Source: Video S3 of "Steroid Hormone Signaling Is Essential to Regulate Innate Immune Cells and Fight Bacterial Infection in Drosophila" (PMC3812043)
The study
The authors block signalling by the steroid hormone ecdysone in hemocytes (macrophage-like blood cells) of Drosophila and compare the cells' shape, movement, phagocytosis and response to wounds and infection around the start of metamorphosis.

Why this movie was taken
It is the control (HmlΔ>GFP, ecdysone signalling not blocked) for the wounding experiments. A UV laser (355 nm) made a square wound of about 40 × 40 µm in the dorsal thoracic epithelium of a living prepupa, near a 'sessile patch', a group of hemocytes attached under the epithelium. The drawn box marks the wound. Hemocytes express GFP (shown in white on black); the epithelium itself is not labelled. Single panel, live confocal imaging, one frame per minute. The film starts immediately after wounding. The printed clock is time after puparium formation, 90 to 290 min. Scale bar 20 µm.

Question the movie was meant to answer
Do hemocytes under the epithelium of a prepupa respond to a nearby wound, and if so, how?

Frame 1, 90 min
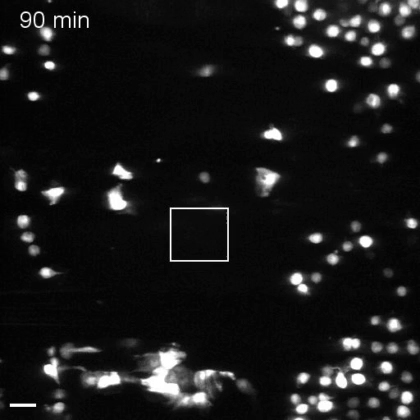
Beneath the prepupa's dorsal thoracic epithelium lies the open body cavity, where hemolymph carries plasmatocytes, the fly's macrophages. In the larva, many of these cells sit attached under the epidermis in sessile patches while others circulate. Around the start of metamorphosis, ecdysone signalling is thought to help turn them into motile, phagocytic cells. The laser has just killed a small square of epithelium. In other Drosophila stages, damaged epithelium releases cues such as hydrogen peroxide, embryonic and pupal hemocytes crawl toward wounds, and larval ones are mostly captured from circulation. This control tests whether attached prepupal hemocytes sense the damage and migrate, or whether cells arrive by drifting in and sticking.

At this moment no response is visible: the wound contains no GFP-positive hemocytes, and the nearest labelled cell is about 20 µm away. Hemocytes to one side are mostly compact and round, about 10 µm across, suggesting little spreading. A clump of overlapping, elongated cells roughly 65 µm from the wound is probably the sessile patch. Several isolated cells nearer the wound are broad or angular, so some hemocytes are already spread on a substrate. One frame cannot show whether they are crawling, and their shapes show no shared orientation toward the wound.

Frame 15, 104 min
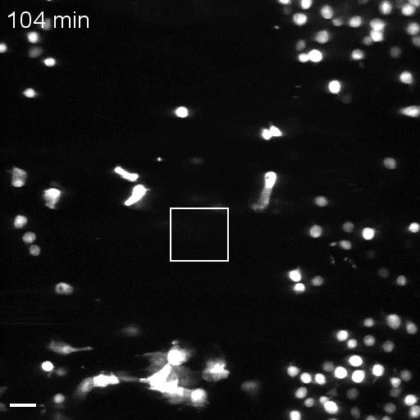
Attached hemocytes on both flanks of the wound are polarizing and beginning to crawl, though none has entered it yet. The broad cell on one side pushed out a thin process within about 2 min, then filled it into a wider protrusion with a faint, splayed tip. That tip gained roughly 10 µm toward the level of the wound while the cell body stayed put, as expected if actin-driven protrusion precedes pulling up the rear. On the opposite flank, two spread cells narrowed into rods; the lower shifted about 16 µm toward the wound, mostly after 97 min, while the upper barely moved. Approach from opposite sides argues against tissue drift and suggests a cue spreading from the damage, though three cells are few and random migration remains possible.

The dim, round cell nearest the wound held still until about 99 min, then crept some 15 µm away as it faded; such gradual movement suggests crawling, not floating. Other round cells jumped, appeared or vanished between frames, so these are probably loose in hemolymph. Some sessile-patch cells compacted, but none visibly left toward the wound.

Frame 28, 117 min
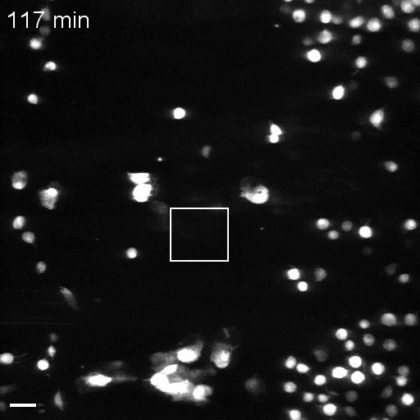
The hemocytes flanking the wound are now completing the crawling cycle: after protruding, they pull their bodies forward, probably by actomyosin contraction at the rear. On one flank, the long-process cell first swung its splayed front sideways toward the wound, then from about 110 min shortened into a compact cell with a broad fan. Its body advanced roughly 14 µm, but the fan now points partly past the wound, so it may still be exploring. Opposite, the upper rod-shaped cell moved about 14 µm closer and shortened against its neighbour. A faint body stretching from that neighbour almost to the wound edge thickened and nearly detached by 117 min, so it is probably a separate, dim cell rather than a lamellipodium.

This continued convergence strengthens the case for directed migration. Two cells on the sessile patch's wound-facing side also raised dim lamellae toward the wound from about 108-112 min, and one shifted about 9 µm closer. A round cell that appeared abruptly at 109 min, probably from hemolymph, has since crept nearer, while more distant round cells show little net movement. No cell body has entered the wound.

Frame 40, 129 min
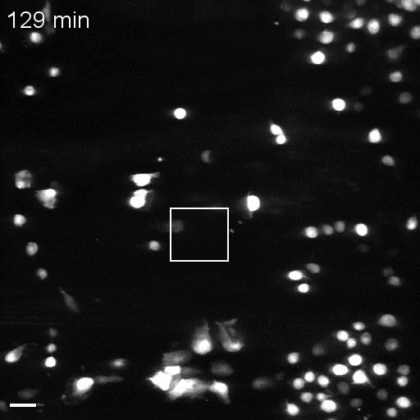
The sessile patch has joined the response more strongly: two hemocytes at its wound-facing edge are now clearly polarized toward the damage. Both extend broad, dim lamellae up to about 20 µm long, with the bright, thick cell body at the rear, a form expected when branched actin pushes a flat front ahead of a contracting tail. Their bodies shifted about 13 µm, partly sideways, and separated from the clump, so attached cells can mobilize; most of the patch stays put.

The dim cell beside the bright pair, either weakly labelled or out of focus, travelled about 19 µm as a rounded body, crossed the wound margin around 123–125 min, then slowed just inside. The small round cell behind it advanced about 18 µm, roughly 1.5 µm/min; such steady progress suggests crawling rather than drifting. Opposite, the fan-bearing cell retracted its fan by about 123 min, then extended a short process wound-ward, consistent with reorienting. The bright pair made little net approach.

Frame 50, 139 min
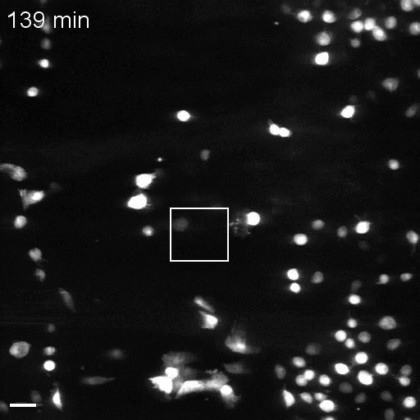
The hemocytes are still converging, and one has now extended its front to the wound margin, suggesting it can probe or clear damaged tissue before its body arrives. Over 131-134 min, the cell that had retracted its fan pushed out a faint, lacy lamella reaching small fragments beside the wound. Its body slid about 11 µm along the margin, with little inward progress. The lacy texture may reflect membrane ruffling around debris, but no uptake is visible.

One mobilized sessile-patch cell pulled its body about 19 µm wound-ward, while the strip ahead of it may be a folded ruffle or a second slender cell. Its partner stayed put and spread sideways, so patch cells respond unequally.

Rounded cells on the debris-probing cell's flank also edged 6-10 µm closer. Across the wound, however, the small round cell I called steadily advancing turned and moved slightly away, so its earlier path is weaker evidence for guidance. The dim cell inside the wound remains almost stationary.

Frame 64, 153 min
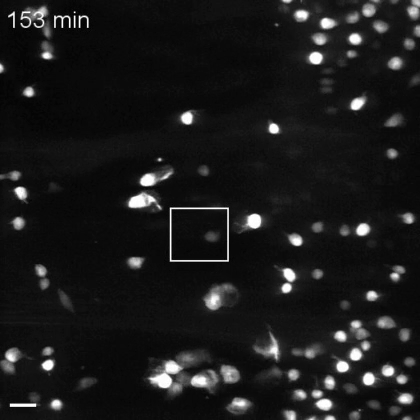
The hemocytes are now spending as much effort choosing a direction as moving. The spread patch cell nearest the wound broadened its front from 144 min and pulled its body about 17 µm closer; the strip ahead of it merged into this one cell, so it was probably a folded ruffle. Its partner grew two competing arms. The one pointing toward the wound collapsed by about 148 min, and the body followed the other sideways, roughly 20 µm, to a bright ridge that is probably its upfolded edge. Any wound cue therefore seems to bias crawling rather than dictate it.

On one flank, the long-compact bright pair repolarized from about 146 min, extending lamellae up to 20 µm with bodies nearly fixed. The lower cell's points toward the wound, but the upper cell's points past it, roughly at right angles. The debris-probing cell remodelled its fan without advancing.

A small dim cell beyond the wound crept about 15 µm toward it by 147 min. The dim cell inside resumed moving, crossing about 26 µm without settling, so entering does not by itself arrest a cell. The small round cell nearby kept moving away. The sessile patch is loosening, though most of its cells are not heading for the wound.

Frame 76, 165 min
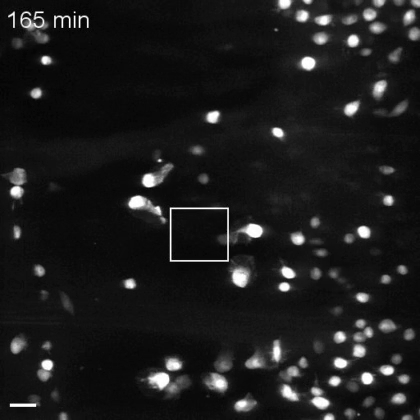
The hemocytes are still approaching the wound, each repeatedly rebuilding its front. The leading patch cell stalled for several minutes around 155-161 min while its broad lamella lagged behind and gathered into a tail. It then raised a new front toward the wound by 163 min and pulled its body after it, ending about 25 µm from its earlier position with its lamella beside the wound corner. Probably rear contraction and adhesion release had to catch up before the cell could commit to that new front.

The debris-probing cell swung its fan along the margin, then drew it into a stalk with a splayed tip. The dim cell has crossed to that margin and now overlaps the tip; contact is not established. One of the bright pair extended an arm to within about 5 µm of the wound, its body anchored.

The partner lost its sheet and became a stationary rod. Another patch cell crawled about 22 µm, mostly sideways, so mobilization exceeds recruitment. The small round cell moved farther away, and a distant cell crossed about 20 µm tangentially.

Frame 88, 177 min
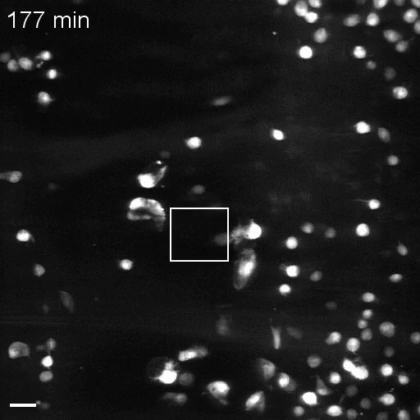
The hemocytes at the wound are now probing and spreading more than advancing, while recruitment from the patch continues. One of the bright pair briefly touched the wound margin with its arm tip around 171-173 min, then widened into an arched, bright-rimmed lamella almost 30 µm across, its body still anchored. Its partner's arm thinned. The debris-probing cell refilled its stalk into a lacy fan against the margin, beside the nearly stationary dim cell; uptake is not visible. The leading patch cell advanced only about 8 µm and spread at both ends, so strong adhesion or competing fronts may be limiting its progress.

A dim patch cell stretched and moved about 27 µm toward the wound, mostly by 173 min, leaving it some 50 µm away. The rod-shaped cell overlapped a neighbour before they separated, so its apparent 10 µm advance is uncertain.

The bright round cell now above the wound is probably a dim cell changing depth, not a new arrival.

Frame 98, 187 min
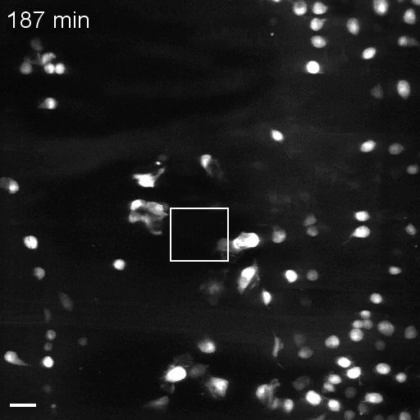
Hemocytes are still being recruited from several directions, while those already at the wound reshape without moving in. The dim patch cell crawled about 30 µm further, roughly 3 µm/min, and spread some 20 µm from the wound. A thin strip ran ahead of it early on and was probably its upfolded leading edge. The round cell above the wound, which I described as changing depth, is clearly motile: it crept about 17 µm, turned wound-ward, and by 187 min had unfolded a broad lamella. A small dim cell crawled about 25 µm to reach a wound corner by about 182 min, but passed it and slipped against the arched cell, still outside. Two small rounded cells on the debris-probing flank drew 8-11 µm nearer, one led by a thin process.

The debris-probing cell retracted, regrew and compacted its lacy fan, staying at the margin beside the dim cell. Dark pockets in its cytoplasm could be GFP-excluding phagosomes or gaps between folds; uptake remains unproven. The leading patch cell slipped back about 8 µm, suggesting its front lost traction. The arched cell extended new lobes along the margin, still anchored.

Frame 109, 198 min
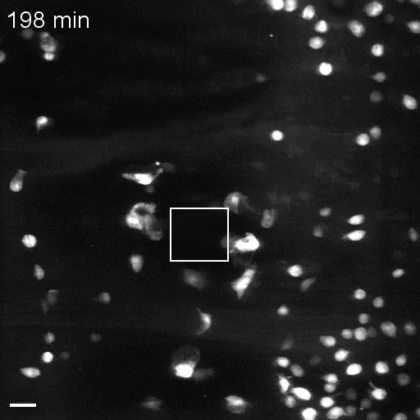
The hemocytes are still gathering at the wound, now around more of its edge. The motile cell that had unfolded a lamella was the most committed: it crawled about 35 µm (roughly 3 µm/min), reached a wound corner by about 194 min, then slowed and edged along the margin, trailing a thin tail. Slowing on arrival fits stronger adhesion or a locally saturated cue, but neither is tested here.

Recruitment from the patch continues. One cell sent a narrow process wound-ward around 191-192 min, advanced about 19 µm and curved into a crescent. A bright patch cell unfolded a broad, dim, wound-facing lamella from 194 min. On the other flank, a round cell lengthened and moved about 13 µm closer, mostly over 192-196 min.

Guidance remains imperfect: the dim patch cell crawled mainly sideways, a small cell retreated about 16 µm, and the leading patch cell extended a side lamella, then narrowed without advancing. The debris-probing cell's lacy fan opened and contracted, exposing changing dark pockets that could be folds or phagosomes.

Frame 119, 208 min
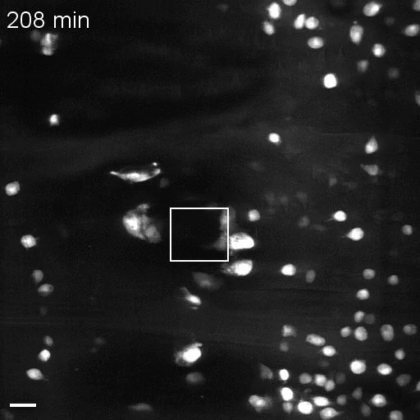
The hemocytes are now packing along the wound margin, and some have begun to spread over it. The committed cell crept about 14 µm round the corner after 203 min and stretched thin along the edge, while the dim cell beside it pushed a faint front about 10 µm inside. Most of the wound remains empty.

The stalled leading patch cell resumed its advance. It reached toward the debris-probing cell at about 200 min, pulled its body roughly 11 µm closer, then turned a lacy front to the wound corner. The two fronts overlapped until about 203 min, then both compacted and a gap opened; this may be contact inhibition, known in embryonic hemocytes.

Recruitment continues at about 2 µm/min: the crescent cell straightened and advanced roughly 20 µm, and the bright patch cell retracted its lamella as its body followed about 14 µm. On the opposite flank, the round cell crawled up to overlap the arched cell by about 205 min. The arched cell's partner only stretched into a 40 µm spindle, without approaching.

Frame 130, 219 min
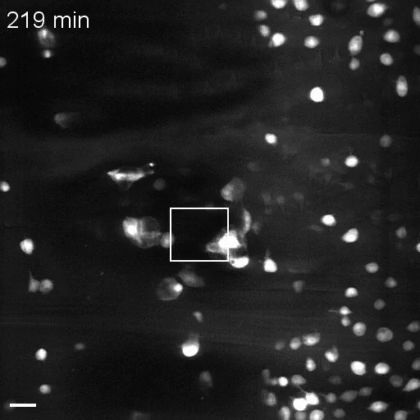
The hemocytes are now clustering at one side of the wound, and the debris-probing cell is finally committing to it. That cell pulled its body about 11 µm onto the margin, then spread a lobed front some 15 µm inside, brightest by 219 min, although the overlapping dim cell may contribute. Beside it, the leading patch cell stretched, then compacted against it, and a small round cell spread into a crescent. This crowding weakens my contact-inhibition suggestion. Perhaps wound cues or matrix override repulsion; clearance of dead tissue remains plausible, but uptake is unproven.

Entry is still reversible: the committed cell rounded up just inside the corner by 212 min, left across the margin by 214 min, then flattened outside. Opposite, a rounded cell reached the edge around 215 min, probably the one that had overlapped the arched cell.

Recruits remain uneven. The crescent cell moved about 14 µm, mostly sideways, and unfolded a broad sheet away from the wound, while the bright patch cell rebuilt and narrowed its lamella with little body advance.

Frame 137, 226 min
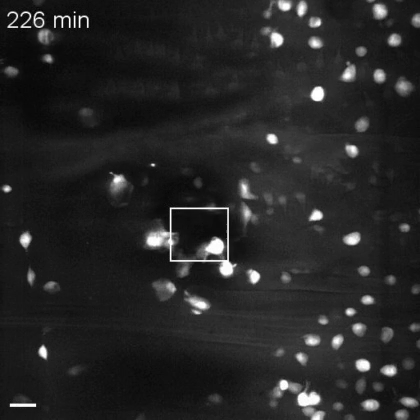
The hemocytes are now moving their bodies, not just their fronts, onto the wound. The debris-probing cell pulled about 11 µm inward, its body crossing the margin by 224 min as the lacy material at its rear was drawn in. It then compacted behind a dim front. Opposite, the long-anchored arched cell finally advanced about 20 µm, probably once rear adhesions released. It now overlaps the small rounded cell at the edge and reaches just inside, though contact or engulfment cannot be distinguished.

Recruitment has quickened: the bright patch cell crawled about 34 µm (nearly 5 µm/min), its body catching up with the thin piece ahead, probably its folded leading edge. The leading patch cell and a round cell behind it shifted 11-15 µm along the same wound corner.

Other cells hold back. Two cells outside the debris-probing flank, probably including the one that had left the wound, narrowed parallel to the margin. The spindle partner shortened and unfolded a sheet without approaching. Most of the wound remains uncovered.

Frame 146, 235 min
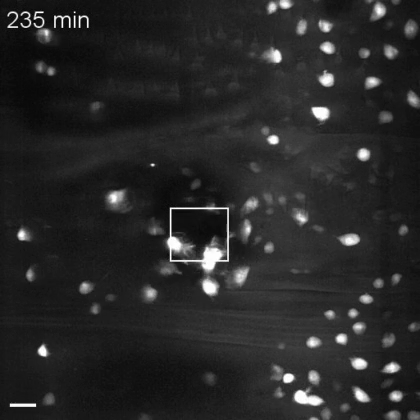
The hemocytes are now anchoring along one edge of the wound and spreading ragged fronts over it, rather than crawling through. The arched cell pulled its body about 16 µm onto the margin, mostly after 230 min, and by 235 min extended frayed processes some 13 µm inside. A dim cell left behind it may be the small rounded cell it had overlapped, which would argue against that cell having been engulfed. Opposite, the debris-probing cell slipped back roughly 6 µm as the leading patch cell pressed against it. They stayed in apparent contact, one sending ragged processes inward, so repulsion on contact is not obvious here. The fraying could reflect actin-rich probing of debris or matrix; uptake remains unproven.

Recruits keep coming: the bright patch cell paused, then advanced about 14 µm after 232 min, and a far-flank cell crawled 26 µm wound-ward, nearly 3 µm/min. The crescent cell instead compacted and moved away. Distant hemocytes also shifted, so general motility contributes. The wound's far half remains empty.

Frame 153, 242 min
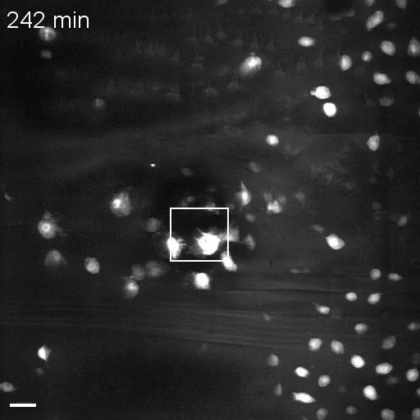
The hemocytes on one edge are now pulling a bulky body into the wound instead of only extending fronts. The paired cells packed there first drew together with the cell behind them, overlapping by 237-238 min. They then resolved into a bright, rounded mass that had shifted about 10 µm inward by 242 min, ringed by short, frayed processes, and a compact cell left outside. I cannot tell whether the mass is one cell or two, but the ragged rim fits continued probing of debris; uptake is still unproven. The arched cell stayed on the margin and shortened its processes.

Recruits are filling in around the same corner. One crawled about 15 µm to reach it, while a dimmer neighbour extended a faint sheet to the margin. A patch-side cell further back advanced about 20 µm (3 µm/min), and two far-flank cells spread and moved 20 µm wound-ward. Two cells on that flank backed away 10-14 µm, so attraction remains a bias. The wound's opposite half still lacks any bright hemocyte.

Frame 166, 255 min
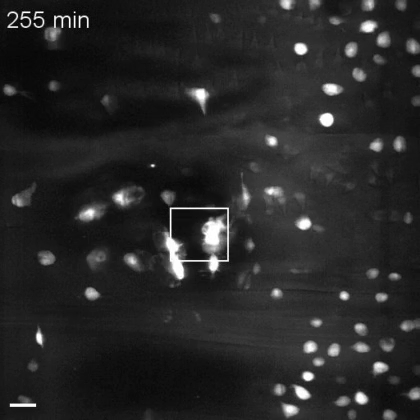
The hemocytes have carried their assault into the wound's far half, which until now held no bright cell. First a dimmer neighbour, which had touched the side margin with a sheet, crossed it from about 243 min and rounded up in the far half by 246 min. Around 244-246 min the arched cell and the mass extended processes that nearly bridged the space between them. By 248 min both had drawn in and rounded, and the mass resolved into two bodies, so it was probably two cells. These rejoined by 251 min, taking in the dimmer cell, then shifted deeper as a frayed, clumped group, its ragged front now about 8 µm from the far edge. The retract-and-respread cycle fits repeated adhesion and probing; uptake is still unproven.

More cells are reaching the margin: a bright one crawled about 20 µm along it to line up against the arched cell, while a dim one travelled 25 µm to the far corner. Recruitment also draws from further out. A far-flank cell advanced about 35 µm, a patch-side cell 28 µm, and a distant cell moved 46 µm, at first obliquely, then pointed a process wound-ward. Some newly visible dim cells and sheets may reflect a focus shift at 255 min.

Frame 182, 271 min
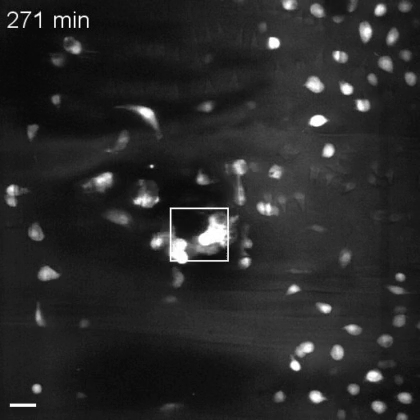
The hemocytes inside the wound are working as a loose, changing cluster, repeatedly joining and parting while they probe its floor. The margin cell fanned out ragged processes by 258 min, then rounded up. By 263 min, bright cells formed a nearly continuous diagonal chain across the wound, probably after this cell moved in to meet the mass. The chain then broke up: a frayed clump stayed on one side, two rounded cells occupied the opposite corner, and a dim sheet stretched between them. Such transient contacts suggest weak cell-cell adhesion rather than a stable plug. One quarter of the wound remains uncovered, and uptake is still unproven.

Recruitment continues: a far-flank cell advanced about 25 µm to almost reach the margin, and two patch-side cells moved 24-30 µm closer. Guidance remains loose, though. The dim far-corner cell skirted the wound for about 30 µm without entering. The distant cell whose process pointed wound-ward crawled some 43 µm mostly sideways, then stretched into a crescent, so that process did not predict its path.

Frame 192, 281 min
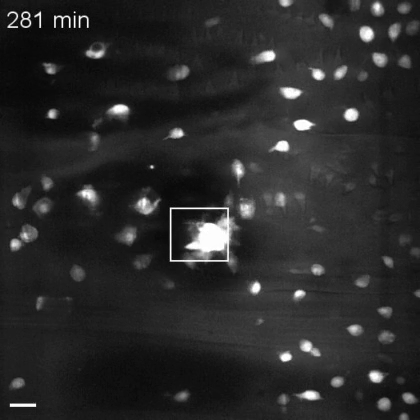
The hemocytes have now drawn together into one compact mass inside the wound. The two rounded cells in the opposite corner stretched toward the frayed clump over 273-276 min and merged with its outline by 278 min, ringed by spiky processes. A flank cell elongated, crossed the margin and joined this mass, probably forming the pointed extension still visible at 281 min. The signal is too saturated to count cells or judge fusion. This tempers my "weak adhesion" reading: contacts can persist, or all the cells may be holding the same debris or a shrinking gap. Because the mass vacated a corner, it is not simply covering the wound, and uptake remains unproven.

One recruit linked to the margin by a thin strand at 273-274 min; the strand disappeared by 276 min, and a process pointed back wound-ward by 281 min. Patch-side cells still approach, one by about 30 µm (3 µm/min). The dim far-corner cell, which had been skirting the wound, turned in and crawled about 25 µm to within 10 µm of the next corner. A distant cell beyond it came some 20 µm nearer, while the distant crescent compacted and moved sideways.

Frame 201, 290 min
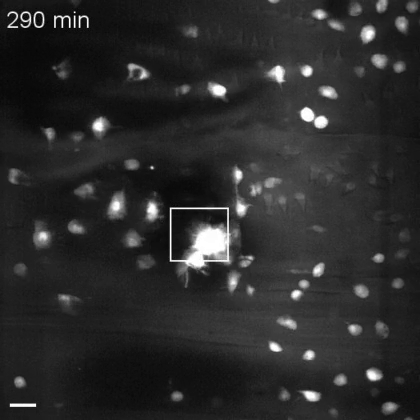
The hemocytes end the film held at the wound as a persistent cluster, with others still converging. The saturated mass drew in its pointed extension by 284 min, then respread. By 290 min a second bright body bulged across the margin, sending frayed processes about 15-20 µm into surrounding tissue, so cells are still probing and the merger was at least partly reversible. Near one corner, two cells were joined by a thin strand from about 286 min, either a retained adhesion or an overlapping process.

Two far-flank cells crawled about 30 µm wound-ward (over 3 µm/min), and a distant bright cell covered about 44 µm, spreading a broad front midway. Other cells moved sideways. One hemocyte over 100 µm away encloses a dark, round space, possibly a large vacuole, so dark pockets are not specific to wound debris.

Attached and distant hemocytes thus reach a wound by biased, reversible crawling; the cue and any debris uptake remain untested here.

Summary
Plasmatocytes under the prepupal epithelium can leave their attachments, extend actin-driven fronts and crawl. At 90 min none lies in the wound and many are clumped in the sessile patch. From about 92–104 min, spread cells on both flanks polarize, and bodies move wound-ward. Two patch cells raise wound-facing lamellae from about 108–112 min and leave the clump by 129 min. Active cells make about 2–3 µm/min, occasionally nearly 5. One dim cell enters at 123–125 min, crosses by about 165 min and then lingers at the opposite margin. Bright cells gather at the margin from about 165–198 min, and bodies move onto the wound from about 219–226 min. Broad lamellae give way to ragged processes there by 235–242 min. Between 242 and 281 min the cells repeatedly join and separate, then form a compact, saturated cluster that persists to 290 min. The patch shrinks steadily and is essentially empty by 230 min. Averaged over tracked cells 30–100 µm from the wound, net approach is weak at first (about 0.2 µm/min at 90–130 min) and about 0.5 after 250 min, when cells 100–150 µm away also close in at about 0.7. Many paths are sideways or reversed, so guidance looks like a bias on general motility. Actin, adhesion and wound signals are not labelled, so those mechanisms are inferred.

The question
Yes: prepupal hemocytes respond to a nearby wound by crawling to it from several directions and accumulating there. The empty wound at 90 min, polarized flank cells by 104 min, margin gathering at 198 min, occupied wound at 242 min and large cluster at 290 min show this. Stepwise protrusion and body retraction show that many arrive by crawling, though capture of some cells from hemolymph is not excluded. Developmental dispersal occurs at the same time: in the study's unwounded control film, cells also speed up (about 0.5 to 0.9 µm/min) and spread out, but show no sustained convergence. That supports a wound bias, though one film of each kind, with different fields, is limited evidence. In the ecdysone-blocked wound film, cells stay slow (about 0.3 µm/min) and very few reach the wound by 230 min. This movie alone does not identify the cue, demonstrate phagocytosis or test ecdysone's role.

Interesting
1. The patch empties almost completely, although many of its cells move sideways and the wound receives only some. Developmental release may supply motile cells that the wound then captures; dispersal without a wound in the control film fits this. I am confident of the dispersal, not its cause. Tracking several unwounded, age-matched prepupae to 290 min, and wounding at different ages, would separate the two.

2. Wound-resident cells become ragged and merge into one saturated mass that leaves much of the wound uncovered. They may be gripping shared debris, following a shrinking gap, aggregating or fusing. The surrounding tissue's faint glow also rises with time except in a dark zone wider than the drawn box, so lost or darkened tissue may extend beyond it, and some cells apparently outside could lie at the true edge. Clustering is clear; its basis is not. Membrane and nuclear markers, labelled epithelium and a dead-cell dye, imaged in three dimensions, would distinguish these.

3. Hemocytes respond unequally: spread cells polarize early, while many compact, round cells to one side, some only about 50 µm away, remain there until at least 198 min. Attachment, depth or maturation may set responsiveness. Confidence is moderate, since distance and depth differ. Photoconverting each group, with depth-resolved tracking and an adhesion reporter, would test this.

